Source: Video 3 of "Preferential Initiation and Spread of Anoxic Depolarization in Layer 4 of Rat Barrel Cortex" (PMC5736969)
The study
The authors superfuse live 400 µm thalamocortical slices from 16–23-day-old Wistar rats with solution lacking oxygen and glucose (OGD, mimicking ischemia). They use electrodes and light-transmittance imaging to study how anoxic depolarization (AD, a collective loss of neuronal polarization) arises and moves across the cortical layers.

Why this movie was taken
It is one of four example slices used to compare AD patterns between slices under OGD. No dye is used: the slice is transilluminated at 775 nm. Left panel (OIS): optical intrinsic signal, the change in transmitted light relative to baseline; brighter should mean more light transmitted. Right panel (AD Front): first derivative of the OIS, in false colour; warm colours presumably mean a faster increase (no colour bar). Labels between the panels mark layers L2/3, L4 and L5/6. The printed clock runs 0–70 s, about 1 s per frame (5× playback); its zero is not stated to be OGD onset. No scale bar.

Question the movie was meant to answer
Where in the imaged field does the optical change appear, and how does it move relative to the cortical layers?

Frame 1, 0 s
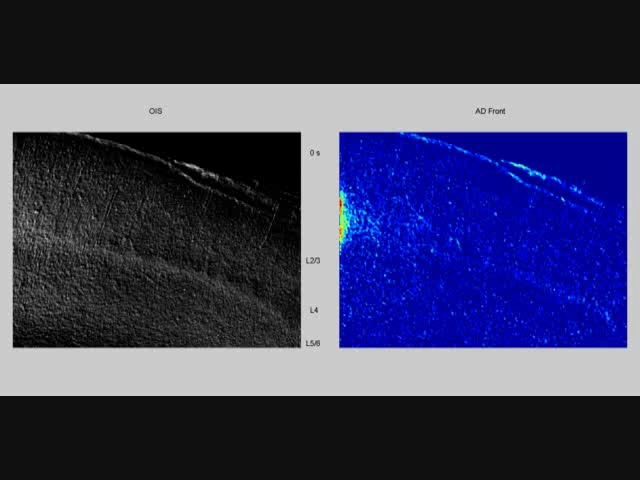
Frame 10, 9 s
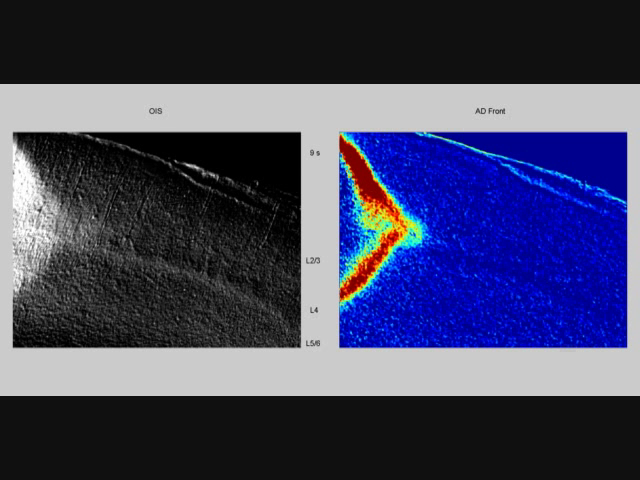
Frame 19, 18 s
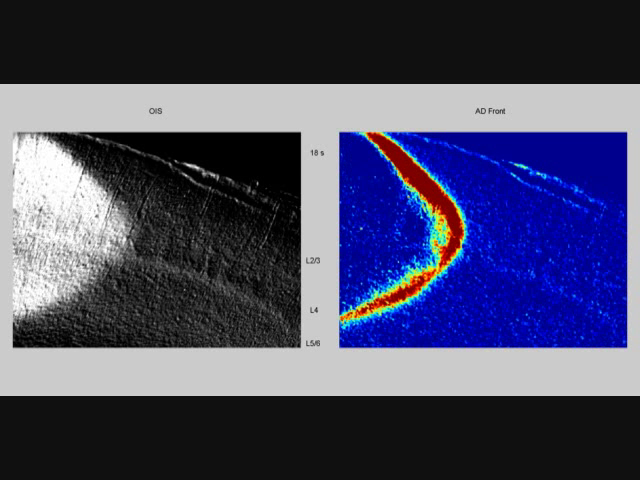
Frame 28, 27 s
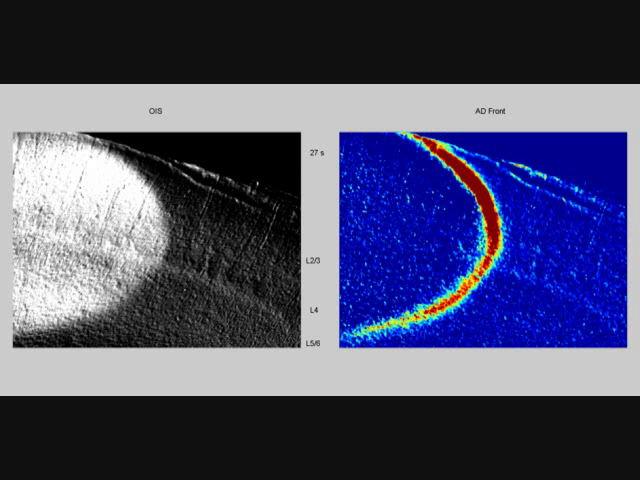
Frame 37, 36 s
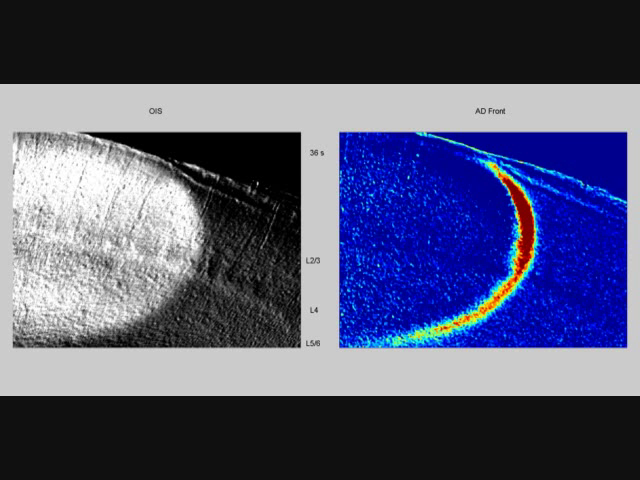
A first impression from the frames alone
L4 swells in two separate steps, with a brief hollow of slow change between them. In frames 9-15 the derivative at the V's tip is a weaker leading edge along L4 and a steeper edge behind it, enclosing a small pocket of low derivative (clearest at frames 11 and 13). L4 tissue therefore brightens, nearly pauses, then brightens again, while L2/3 and L5/6 show a single steep band. The gap is almost closed by frame 19, although a faint fringe persists later. A weak rise alone could be diffusion of K+ ahead of the wave, but a pocket with its own leading edge suggests two processes or two cell compartments: for example astrocytic or presynaptic swelling first and neuronal collapse second, or L4 depolarizing at one slice depth before the other. The cause is inference. Scatter from bright neighbours should blur into a smooth fringe rather than a pocket.

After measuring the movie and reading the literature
Patches of layer 4 brighten in two steps
As an oxygen- and sugar-starved brain slice loses polarity, two small patches of layer 4 in this slice, and one patch in each of two other slices, brighten in two steps 4–7 seconds apart instead of one; the cause is untested.

The cause of this effect cannot be tested in the movie: there is no depth resolution, voltage, potassium or drug. What can be tested is whether the two-step rise is real.

When a rat cortical slice is deprived of oxygen and glucose, a wave of collapse crosses it and the tissue becomes more transparent. Here it enters from the left, led by layer 4. The first reader saw a hollow of slow change inside its tip. In the transmitted-light panel, two patches of layer 4 rise, slow to about half to two thirds of their peak rate, and speed up again 4 s later. The second patch runs 5 s after the first, so a common frame fault does not explain it. The patches are hardly saturated, and simulated single rises give such a dip in 2% of trials. No pixel in the tested layer 2/3 and layer 5 bands beside them passes, although layer 2/3 clips late. The two-step pixels are 14% and 9% of the layer 4 band in the first part of the field and almost none beyond. So the reader's observation holds for two patches, not for layer 4 as a whole.

In other movies, one credible patch each appears in Videos 1 and 2, at the places where the collapse starts. Video 4 shows a hollow loop but no qualifying patch, and Video 7 is too unsteady. That is three of five movies measured, counting this one.

The reading I prefer, at about 40%, is that a patch is recruited in two parts, the second perhaps at another depth. A faint bump beside the front opens into a ring, and 4 s at published speeds covers part of the slice thickness. Several measurements go against a stronger claim. The bump is only about one grey level above its trough. In one patch both steps travel at the same pace, which argues against filling-in from the sides. Hollows match late dark patches in two of three movies and oppose them in the third, and they drift with the wave, so barrel identity is unproven. The reader's two-compartment idea remains possible at about 20%; early darkening and light from the flanks also remain.

The paper reports barrel ignition and layer 4 preference, and its Figure 3 contains rings and a small loop, but it does not describe a two-step rise. Figures 5 and 6 were read only as text. What is left as new is the timing measurement, a finer-scale case of known patchy ignition; open-literature searches found no match.

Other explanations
1. Two cell compartments (astrocytic or presynaptic swelling, then neurons), the reader's lead: ~20%. For: two inflections, in L4, similar lag within this slice. Against: not seen in most of L4; gap 4-7 s across slices. No pharmacology.
2. Swelling overlapped by early darkening (beading): ~15%. For: P2 darkens after its peak (-4 per s); dips match late dark patches in 2 of 3 movies. Against: needs a brief negative component that ends mid-rise; Video 2 has the opposite sign.
3. Light scattered from bright L2/3 and L5/6 flanks: ~15%. For: second step comes within about 1-2 s of the adjacent flank peaks. Against: it lags them, and the effect is absent further along L4 though flanks remain bright.
4. Display scaling, irregular frames or noise: ~10%. For: frame 17 irregularity; false single-frame dips in Video 1. Against: multi-frame valleys at different times in P1 and P2, unsaturated OIS, 2% null.

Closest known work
Nearest: PMC5736969 (source, opened). Same: patchy barrel ignition, L4-led spread, rings visible in Fig 3. Left as new: the measured two-step rise in time within L4 patches and its gap; no new mechanism.
PMC9410770 (passages opened): model of 400 µm slices in which SD runs through the core and the periphery of a perfused slice resists. Same depth idea; no light signal, no layers, and under full OGD the gradient may differ.
PMC3430631 (passages opened): four optical phases over tens of seconds to minutes in hippocampus; not two steps in 4 s.
PMC6305551 (passages opened): same lab, tissue expansion after AD, slower.
PMC7643106 (passages opened): L4 neurons depolarize rapidly together with the LFP shift; no two-step light rise in the passages read.
PMC10034194 (abstract only): neonatal two-stage depolarization over tens of minutes.

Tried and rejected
- Common dropped frame or colour scaling as full cause: rejected, P1 and P2 valleys fall at different times in raw OIS.
- Saturation: rejected for L4 patches, not for L2/3.
- Noise alone: unlikely, 2% null.
- Dips at the pia, the frame bottom, Video 7 cut edges and two of three Video 1 patches: discarded as low signal, flicker or single-frame faults.
- 'Hollows are barrels' as a rule: rejected, 2 of 3 movies agree and hollows drift.
- 'L4 swells in two steps' as a layer-wide rule: rejected.
- Pure filling-in from the flanks: weakened by equal pace of both steps in P2.

